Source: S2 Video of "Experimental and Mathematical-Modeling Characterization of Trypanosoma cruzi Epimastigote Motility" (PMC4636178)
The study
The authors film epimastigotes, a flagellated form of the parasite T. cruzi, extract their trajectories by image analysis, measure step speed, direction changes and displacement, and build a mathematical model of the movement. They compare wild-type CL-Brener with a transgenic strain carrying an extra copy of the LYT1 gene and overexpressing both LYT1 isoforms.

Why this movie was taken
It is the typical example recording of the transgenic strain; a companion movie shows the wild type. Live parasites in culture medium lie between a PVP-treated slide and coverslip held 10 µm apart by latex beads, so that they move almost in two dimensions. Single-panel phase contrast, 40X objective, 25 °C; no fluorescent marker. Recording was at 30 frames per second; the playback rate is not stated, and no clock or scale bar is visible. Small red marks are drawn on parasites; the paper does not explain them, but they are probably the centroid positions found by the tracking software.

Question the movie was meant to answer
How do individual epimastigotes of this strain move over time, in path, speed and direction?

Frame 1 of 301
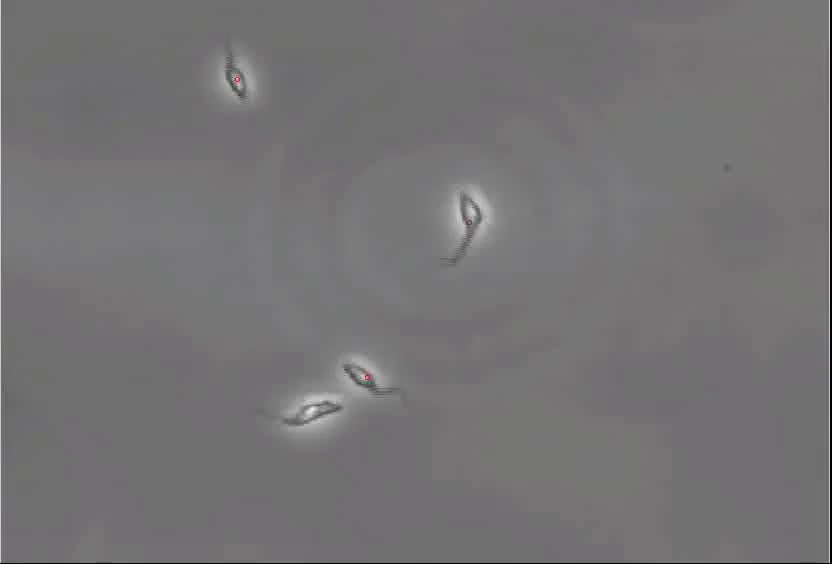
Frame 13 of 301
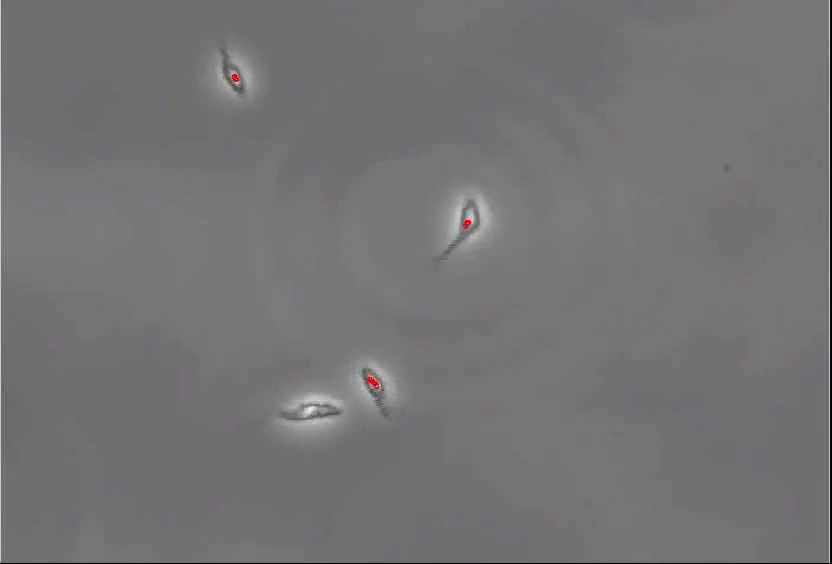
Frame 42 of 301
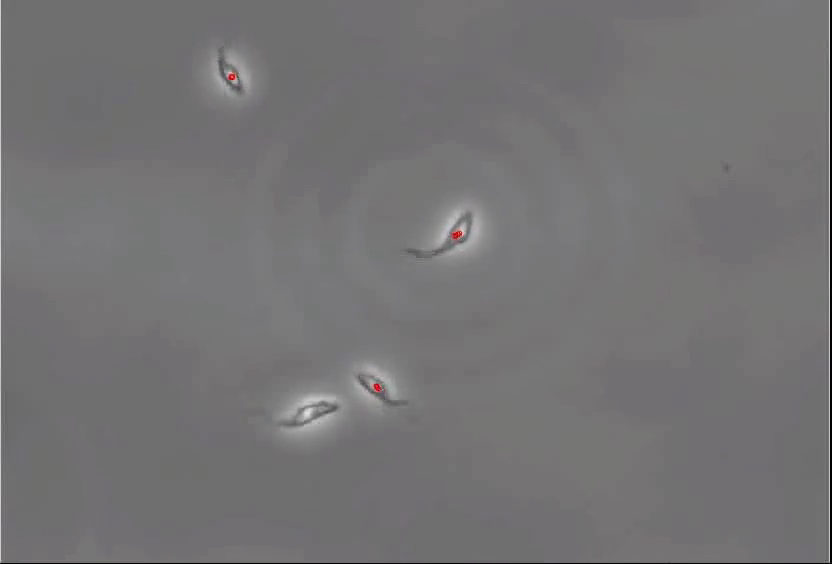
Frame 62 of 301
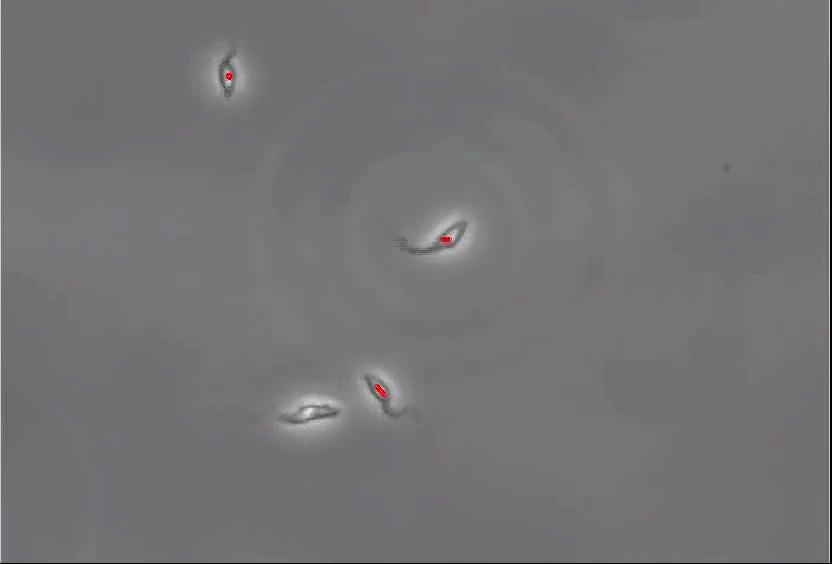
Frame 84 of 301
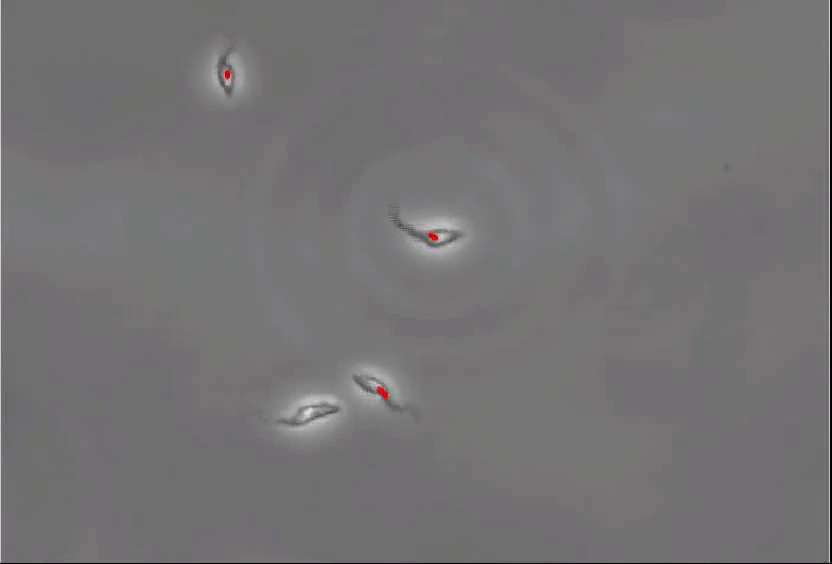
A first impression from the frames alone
One built-in bend could explain both the arc and the swinging: one cell rolls, the other does not. Frames: the central cell keeps its bend on one side and traces an arc through nearly a full turn; the neighbour's bend appears on both sides in turn and its course does not close into an arc. Established: a swimmer with a fixed bend circles if it does not roll, and a roll averages the bias into a straighter or helical path. Inference: both cells may carry a similar bend and differ only in whether they roll, perhaps because of distance from the glass. This would join two patterns that the notes treat as different beating behaviours. The body swings are large and the snap takes only a few frames, so roll would have to be uneven.

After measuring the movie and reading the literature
Side-switching tail bends; rigid rolling unlikely
One Chagas parasite circles with its tail held to one side while one neighbour swings its tail to both sides; the tail straightens as it crosses over, which rolling of one fixed bend would not produce, although some rolling was not ruled out.

First, what is missing: nothing in this film labels the neighbour's roll, depth is unknown, and no cell known to roll was available as a control. The verdict rests on 1 circling and 1 side-switching cell in 1 movie.

The first reader described both correctly. The central parasite is pulled round an arc with its flagellum on its right: the heading turns 322° clockwise, and the flagellum lies more than 10° to the right in 97% of frames. Its outline bulges left at every heading, so it makes no full roll. The neighbour's flagellum crosses between left and right six times, in spells of 7-35 frames, without steady turning.

The proposed link is one built-in bend, with only the neighbour rolling. Rolling a rigid, nearly right-angled bend would leave the tip's reach along the body unchanged during the crossing (15 px, simulation). The neighbour's reach is 14-19 px at the extremes and 34 px near the axis. All 5 crossings listed frame by frame show the longer reach; the sixth was not listed. The straightened flagellum can be seen, and in two spells its near and far parts curve to opposite sides. Bend sizes differ too, about 40° against 60-95°.

Several results are weaker or contrary. In the central cell reach is not larger near the axis (36 against 40 px), so missed tips affect this measure. The neighbour seems to turn away from its held bend and the central cell toward its own, but only 13 and 8 frames are strictly held. The body's counter-swing (r -0.87) is partly geometric. A third cell holds the same 39° bend without circling, but barely swims. The neighbour's outline asymmetry changes sign, so some roll remains possible. The dark rim, which looked like a natural label, is mostly shading common to all 4 cells.

The likeliest account is steady biased swimming in one cell and slow active bending in the other. That the second is the reversed, asymmetric beat is inference; wave direction cannot be read at 30 frames per second. PMC7522242 summarises earlier work showing that epimastigotes switch between symmetric and asymmetric beats to reorient. That non-rolling swimmers circle and rolling ones straighten is established in sperm and trypanosomatids.

The source paper records persistent and tumbling motion, but its flagellar angle is unsigned and its transverse velocities pooled. Fig 5 was not opened. The wild-type film gives no matched pair. Little is new.

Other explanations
(a) Same rigid bend, neighbour rolls (the proposal): about 6%. For: central cell circles with one face showing; principle established. Against: reach doubles at crossing in 5 of 5 listed crossings, S-shapes, different bend size.
(b) Active bending together with uneven roll in the neighbour: about 18%. For: outline skew changes sign; cells in the wild-type movie can tilt. Against: neighbour stays elongated (median aspect 2.0-2.5 in the bend classes measured), although a pure roll about the long axis would not change this; no roll is needed.
(c) Neighbour lightly stuck or hindered by the adjacent cell as the main cause: about 5%. For: forward speed 0.16 versus 0.57 px/frame. Against: it moves 68 px. The same applies to the third cell (0.06 px/frame), which weakens it as a counterexample.
(d) Artefact: about 1%. No repeated frames; outlines follow the cells in most checked frames.

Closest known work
Nearest opened: PMC7522242 (passages): summarises the group's earlier work that T. cruzi epimastigotes swim by symmetric tip-to-base beats interrupted by highly asymmetric base-to-tip beats, and that switching reorients them. Same organism, stage and two behaviours; the passages do not give bend side. Left as new: only the signed description of one cell holding large bends on both sides in turn.
PMC6737910 (passages): epimastigote beat near-planar, reversed beat asymmetrical.
PMC5308837 (passages): curvature gives circular paths, longitudinal rotation straightens them; shown/simulated in T. brucei and Leishmania. The proposal's principle.
PMC4354980 (passages): non-rolling mouse sperm circle, rolling ones average straight. Same idea, other cell.
PMC7595685 (passages): Leishmania asymmetric beat has fixed polarity; differs from both-sided bends here.
PMC3263639 (not opened; cited): original epimastigote beating study.

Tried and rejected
Dark-rim side as a natural label: the neighbour's dark rim stays on its right while the flagellum changes sides, apparently refuting roll. Rejected: in all 4 cells the rim faces the same image direction (about -120°, R2 0.84; central cell alone R2 0.78), so it is mostly shading.
Outline skew as label in the neighbour: changes sign over time, uninformative.
Steering sign: too few strictly held frames (13 and 8) and confounded by counter-rotation; demoted.
Flagellum arc length by bend class: 20-24 px throughout, no foreshortening at crossing; tip drop-out makes it only weak support.
Body aspect as a roll test: cannot detect roll about the long axis.
Course angle of the neighbour: too noisy.
First segmentation latched onto the unmarked cell; corrected.

